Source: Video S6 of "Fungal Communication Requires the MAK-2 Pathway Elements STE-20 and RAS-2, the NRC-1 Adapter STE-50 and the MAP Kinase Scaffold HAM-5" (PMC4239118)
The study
Germinating spores of N. crassa can sense one another, grow towards each other and fuse. This self-signalling depends on the MAK-2 MAP kinase cascade. The authors look for further proteins that act with the cascade, tag candidates with fluorescent proteins and film them in living cells.

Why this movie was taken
It follows one candidate, the Ste20-related kinase STE-20, in two neighbouring germlings. Green is STE-20 fused to GFP, described as a functional fusion; it is the only marker shown. The bright bodies inside the cells are not identified in the paper. Single panel, spinning disc confocal, 63x water objective. The printed clock, read as minutes:seconds, runs from 0 to 23:40.849 over 45 frames, about 32 s per frame if evenly spaced (the methods state 20 s intervals). No scale bar is visible in the frames seen.

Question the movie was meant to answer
Where is STE-20-GFP in two interacting germlings, and does its distribution change over time?

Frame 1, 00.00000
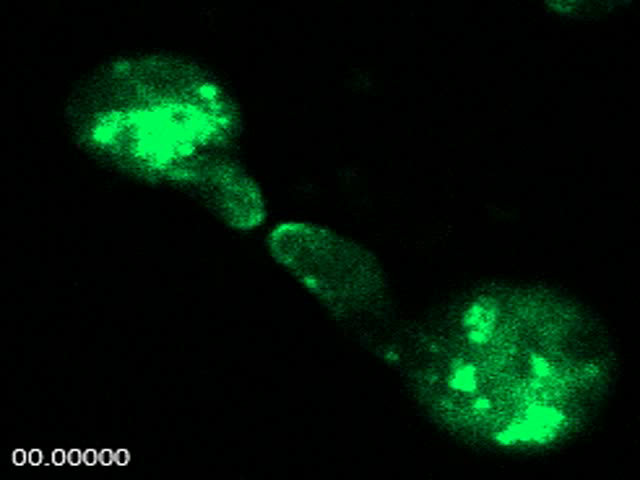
Two germinated spores of one strain are courting: each has sent a short germ tube out of its rounded spore body straight toward the other, and the tips now face each other across a narrow unlabelled gap, so they have probably homed in but not yet fused. From other work, N. crassa germlings find each other by secreting and sensing a still unidentified signal. The MAP kinase cascade NRC-1, MEK-2, MAK-2 relays it, and MAK-2 and the protein SO take turns at the paired tips every few minutes, apparently letting identical cells alternate between sending and receiving. In yeast, Ste20-type kinases are recruited to the cortex by Cdc42 and activate the top kinase of such a cascade. The movie asks whether STE-20 sits where this signalling happens, and whether it comes and goes.

At this moment STE-20-GFP lines the cortex of both facing tips, as a distinct cap in the germling with the larger spore body and a fainter rim in its partner, above a diffuse cytoplasmic pool. One frame cannot tell whether that inequality is alternation or just focus and expression. The intense bodies in the spores are unidentified; they could be vacuolar GFP or autofluorescence, so I would not read them as signalling sites.

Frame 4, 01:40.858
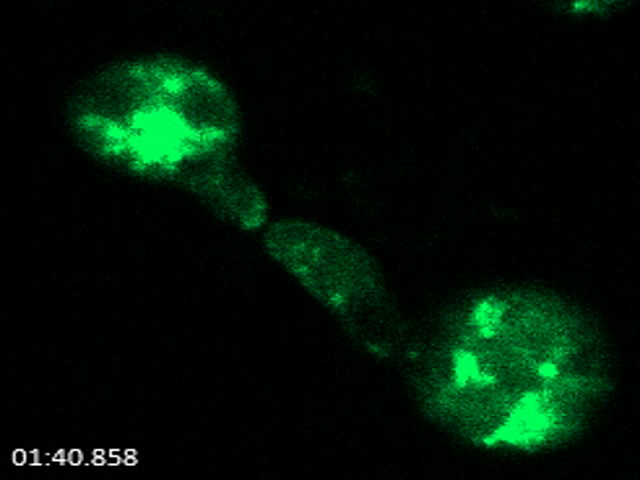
The two germlings keep growing at each other: both tips edge forward and the gap narrows by up to half by 01:20, but a dark channel still separates them at 01:40, so they have not clearly touched. Growth is slow next to the change in STE-20-GFP. The kinase stays capped on the larger germling's tip for at least 80 s, drawing in to a small spot at the point facing its partner, then is lost within the last 20 s, leaving a tip no brighter than its cytoplasm. The partner keeps a modest crescent at its tip throughout, about two to three times its own cytoplasm, so the earlier inequality is now reversed.

STE-20 is probably bound reversibly at the cortex, released faster than it is replaced. The larger tube's cytoplasm dims only about a fifth while its cap vanishes, and the partner's cap survives, so a focus shift alone is an unlikely cause. The fade would fit the first half of an alternation, but the partner shows no matching gain. The unidentified bodies rearrange inside both spores, as mobile organelles would, with no evident link to the tips.

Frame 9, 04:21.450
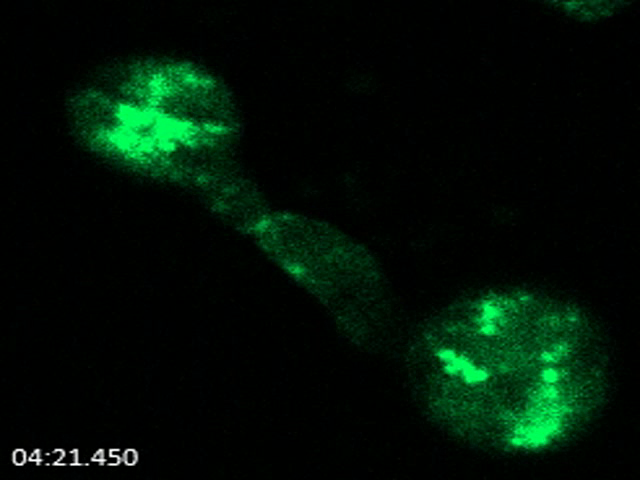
The germlings have moved from courting to touching, and STE-20-GFP has passed through a one-sided phase on the way. The larger germling's tip stays without its cap as the gap closes at about 02:40. Apart from a weak spot at the junction at 02:40, the kinase then lies mainly on the partner's side, as a crescent lining its rounded tip at 03:20 and 04:00. Only at 04:21 does that crescent give way to a compact focus at the junction.

From 01:40 to 04:00, then, the partner's tip alone carries a clear cap. One tip empty while the other is capped for two minutes is what a single turn of alternation could look like; in other work each MAK-2 turn at a tip lasts about four minutes (PMC6455062). The partner never brightens as its neighbour empties, however, so one-sided release fits too. The junction focus could belong to either cell or both, since two membranes this close cannot be told apart.

In other work, the MAK-2 scaffold HAM-5 stays at the contact until the cytoplasms mix (PMC4238974), so STE-20 may act there in adhesion or wall remodelling. Nothing shows fusion. A small unidentified body in the larger germling's tube creeps toward its tip, perhaps an organelle.

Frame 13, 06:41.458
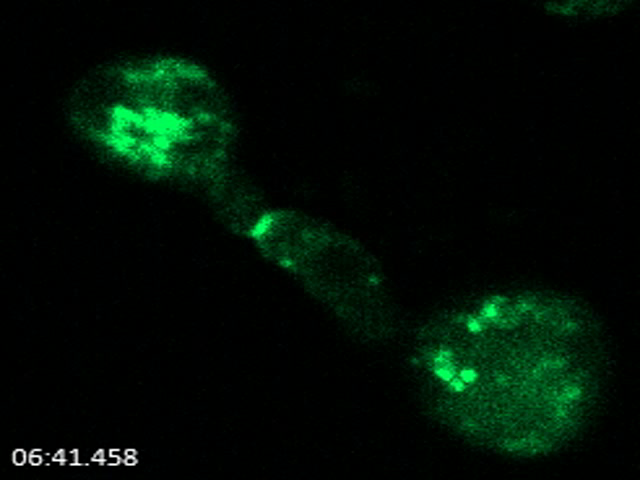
The joined germlings are now building up STE-20 at their contact. The weak focus sharpens by about 05:20, lengthens into a bright bar by 06:00 and spans the interface at 06:41, when it is at least four times as bright as the larger spore's cytoplasm. Both germ tubes remain dim, so this is local recruitment rather than general brightening. Probably the kinase binds from the cytoplasmic pool to cortex made sticky by active polarity proteins such as Cdc42, and is retained there. Which cell supplies it remains unresolved.

A lasting signal at the contact does not tell an alternating protein from a steady one. In other work, proteins that alternate between tips during homing also gather at the contact once cells touch: HAM-5, the MAK-2 scaffold, stays there until the cytoplasms mix (PMC4238974), and SO accumulates there too (PMC13075794). The bar still marks the interface between the cells, and nothing shows a pore opening.

In the larger spore, the unidentified bodies break into separate rounded pieces, and the mass at the spore's far side fades, perhaps by moving out of focus. Their rearrangement has no evident tie to the contact.

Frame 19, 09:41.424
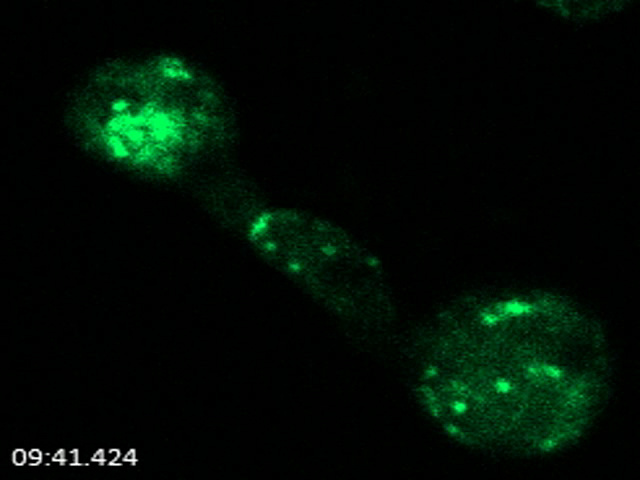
The touching germlings are maintaining STE-20 at their junction rather than adding more. The bar dims by 07:00, partly recovers, weakens again around 08:00 to 08:40 and is strong again by 09:20 to 09:41, while its position stays fixed. Such swings are probably binding and release at the cortex, or small focus changes; they show no clear rhythm. The kinase has now marked this contact for about seven minutes. This shows stable recruitment after touching but leaves open whether STE-20 alternates between tips during homing, since the companion films of the cascade proteins STE-50 and HAM-5 show both swapping tips first and then settling at the contact. The bar follows the curve of the larger germling's tip, hinting that much of it lies there.

The partner's tube grows dimmer than its neighbour's, perhaps through focus. Both cells carry the same label, so tube brightness cannot report whether cytoplasm is mixing. In the larger spore, the cluster near the germ tube disperses and one body moves inward by about 08:00. More small bodies appear in its tube, perhaps moving vesicles or vacuoles, with no shown link to STE-20 at the contact.

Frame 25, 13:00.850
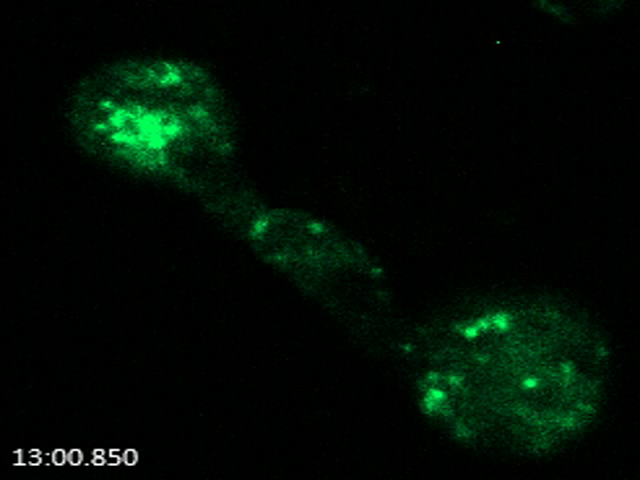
The germlings hold their contact, and STE-20 on it keeps rising and falling with only a modest net loss. The kinase spans the interface as a bar through about 10:40, weakens by 11:20 to 12:00, returns at 12:20, and is a shorter, fainter patch at 13:00. The cytoplasm also dims steadily, as bleaching would cause. Compared with the larger spore's cytoplasm, the contact is about fourfold brighter at 10:20, threefold at 12:00 and fourfold again at 12:20. The dip is therefore largely reversed, as reversible cortical binding or a small focus change would allow, and much of the later dimness is probably bleaching. No other part of either tip cortex gains a cap as the bar weakens, so the contact remains the one recruiting site after about ten minutes.

The partner's tube is now nearly as bright as its neighbour's, most likely a focus change. No body visibly crosses the junction, and fusion remains unshown.

In the larger spore, one unidentified cluster compacts by 11:20 to 12:00, then stretches into a chain, perhaps vacuoles changing shape, with no evident tie to the contact.

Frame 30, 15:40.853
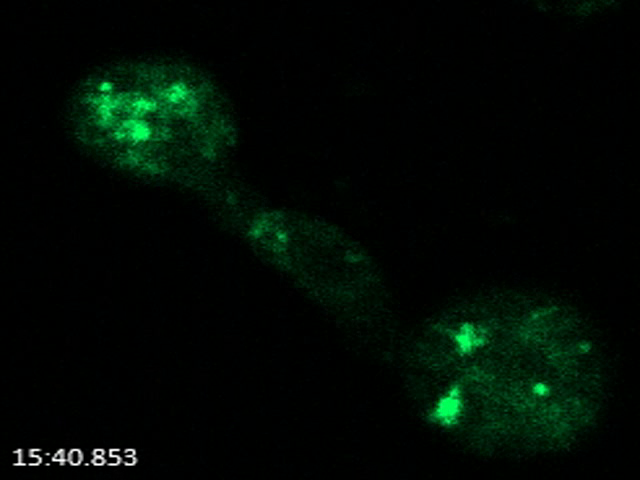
The germlings keep a dimmer, less stable layer of STE-20 at their contact. It is a short bar at 14:00, a blurred patch at 14:40 still two to three times as bright as the tubes, a curved rim at 15:00 and a faint patch at 15:40. It does not regain the brightness of 06:00 to 09:40, but the cytoplasm has lost about two fifths of its signal since 06:41, so bleaching probably explains much of the dimming. Relative to the larger spore's cytoplasm the contact falls only from about fourfold to roughly three, which leaves room for a modest real loss or a focus change. The rim follows the larger germling's rounded tip, strengthening the hint that much of the remaining STE-20 sits on that side. The partner's tip gains no separate cap when it dips.

The larger germling's tip keeps its curved edge against the partner, and fusion remains unshown. A small body lies just behind the contact at 15:40, perhaps an organelle or vesicle cluster. In the spores, the partner's large cluster loosens into separate bodies, while the larger spore's scattered ones gather mainly into two clumps, so these opposite rearrangements suggest no shared link to signalling.

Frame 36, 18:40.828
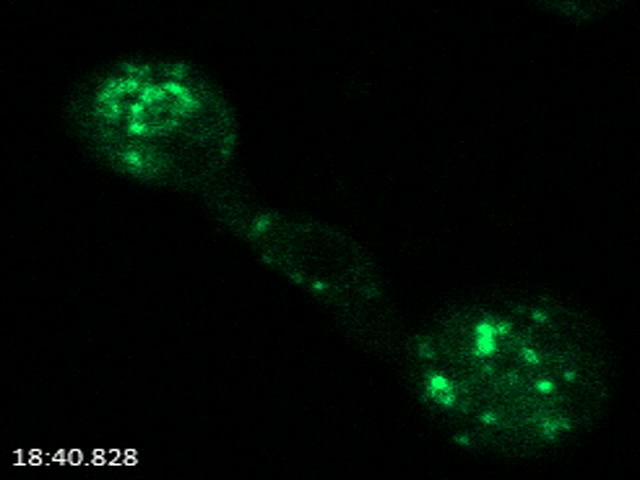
The germlings come close to losing STE-20 from their contact and then recover it. At 16:02 the junction holds only a faint spot, beside a brighter body in the larger germling's tube, and is less than twice as bright as the larger spore's cytoplasm. It rebounds to about threefold by 17:21 and stays near that level, as a small focus or short bar, to 18:40. The cortex has therefore not stopped taking up kinase, so this looks like a deep swing in reversible binding, or a brief focus change, rather than a wind-down. The low absolute brightness owes much to bleaching, since the cytoplasm is dim as well. Neither tip gains a cap elsewhere, and no body crosses the junction to show fusion.

In the larger germling's tube, a small body behind the tip at 16:40 appears to slide along one flank toward its spore by 18:20, then barely moves. If it is the same body throughout, it is probably an organelle carried away from the contact rather than STE-20 leaving the cortex. The tube's centre stays dark, perhaps a vacuole excluding GFP. In the larger spore, the two clumps loosen and more small bodies appear, while the partner's bodies form a ring-like network by 18:40, as remodelling vacuoles might.

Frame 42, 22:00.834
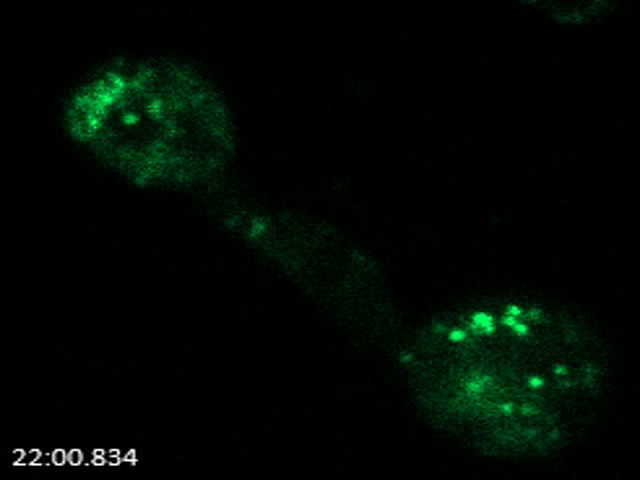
The germlings still hold STE-20 at their contact, which weakens and partly recovers again, probably by binding and release of the kinase. The focus spreads into a dim bar across the interface at 19:20, is weakest at 20:01, climbs slowly through 20:20 to 21:20 and is a brighter compact spot at 22:00. Even at its weakest it stays more than twice as bright as the tubes on either side, so the contact never loses its kinase, though focus could contribute to the dip. A fainter spot just inside the partner's tube at 22:00 could be kinase or an organelle; one frame cannot show that it crossed. No rival cap forms, and fusion remains unshown.

In the larger germling's tube, a flank body shifts toward the contact by 19:20, and others lie nearer the spore by 20:01, so the one-way transport suggested earlier looks doubtful. The dark centre fills in by 22:00, perhaps as a vacuole moves out of focus.

The larger spore's clusters split into rounded bodies, while the partner's network retreats to its far flank, leaving a dark, vacuole-like region; neither change tracks STE-20 at the contact.

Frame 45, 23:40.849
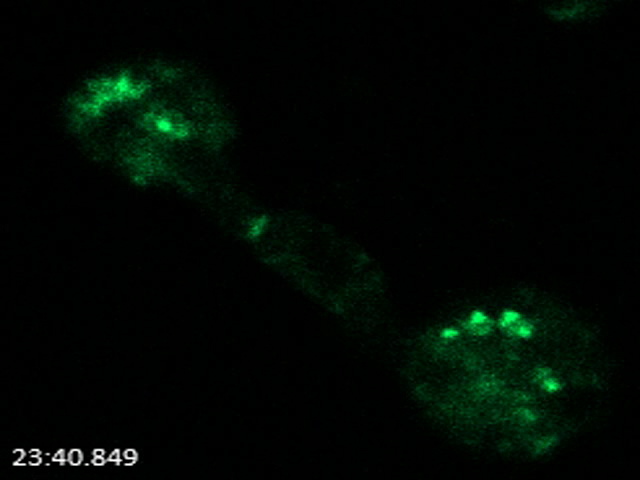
The germlings finish the movie still joined and still recruiting STE-20 to their contact. The bar is dim at 22:40, brightens sharply by 23:00 and still spans much of the interface at 23:40, while both tubes stay dim, so cortical binding has probably outpaced release again. Relative to the larger spore's cytoplasm the contact is again about four times brighter, close to the ratio measured at 06:41, although bleaching has cut the cytoplasm to about a third of its starting level. The site therefore keeps its pull on the kinase; a focus shift could add to the gain. The faint spot inside the partner's tube persists at 22:40, slightly nearer the contact, and is gone by 23:00, so it gives no evidence of transfer.

Across the movie, STE-20 goes from caps on both facing tips, through about two minutes on the partner's tip alone, to one fluctuating contact site held for about 20 minutes. Full tip-to-tip alternation is not seen, but homing was filmed for under three minutes, too short to exclude it. STE-20 may support signalling or wall remodelling at the contact, but its localisation alone cannot show this. Fusion remains unshown.

The partner spore's two inner bodies give way to one brighter body, perhaps by clustering, with no evident tie to the contact.

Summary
Germlings of one strain sense each other, grow together and fuse, using the MAK-2 cascade. Ste20-type kinases probably act upstream at the cortex. At 0:00, STE-20 caps both facing tips, more strongly in the larger germling, above a cytoplasmic pool. By 01:40 the gap has narrowed and the larger germling's cap has gone, while the partner keeps its own until 04:00. The tips meet at about 02:40, and STE-20 collects at the contact, as a weak focus at 04:21 and a bright bar by 06:00. It then rises and falls there, with its deepest dips at 16:02 and 20:01, but never disappears. The cytoplasm falls to about a third of its starting brightness, so most of the apparent thinning is probably bleaching. Relative to the larger spore's cytoplasm, the contact is about fourfold brighter at 06:41, 12:20 and 23:40. The kinase probably binds the contact cortex reversibly, held by local polarity signals. Both cells carry the same label, so cytoplasmic mixing could not be seen and fusion is not shown.

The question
The movie answers it partly. STE-20-GFP lies on both facing tips before contact (0:00), and afterwards at the contact, with a diffuse cytoplasmic pool throughout (04:21, 13:00, 18:40, 23:40). Its distribution does change: two caps, then the partner's cap alone (01:40 to 04:00), then one site whose intensity varies without a clear rhythm. I see no full tip-to-tip alternation like that reported for MAK-2 and SO. The one-sided phase could be a single turn, but the partner did not brighten as its neighbour emptied. Homing was filmed for under three minutes, less than one turn of about four minutes (PMC6455062), so alternation is not excluded. The long stay at the contact does not count against it either: HAM-5, which alternates during homing, also stays at the contact (PMC4238974). One pair, in one marker, cannot establish what STE-20 does there.

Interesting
1. The larger germling loses its cap before contact, the partner alone keeps one for about two minutes, and STE-20 then builds up at the junction. Contact may trigger a second recruitment, or this may be one turn of alternation. Confidence is low to moderate: it is one event, although the larger tube dims far less than its cap, so focus alone is unlikely. Filming many pairs from further apart, with MAK-2 or SO in a second colour, would test it.

2. The contact is about as enriched over the cytoplasm at 23:40 as at 06:41, after two deep dips. The site may keep a strong affinity for the kinase while fusion is delayed. I am fairly sure of the retention, less of the cause of the swings. Photobleaching recovery would measure exchange; tagging only one partner would show which side holds the kinase, and free cytoplasmic mCherry in one partner would reveal fusion.

3. The partner spore's compact bright mass becomes a ring-like network by 18:40, then separate clusters. Vacuoles may be remodelling, but confidence is low because focus and autofluorescence are possible. Untagged controls, vacuole dye and z-stacks would test this.

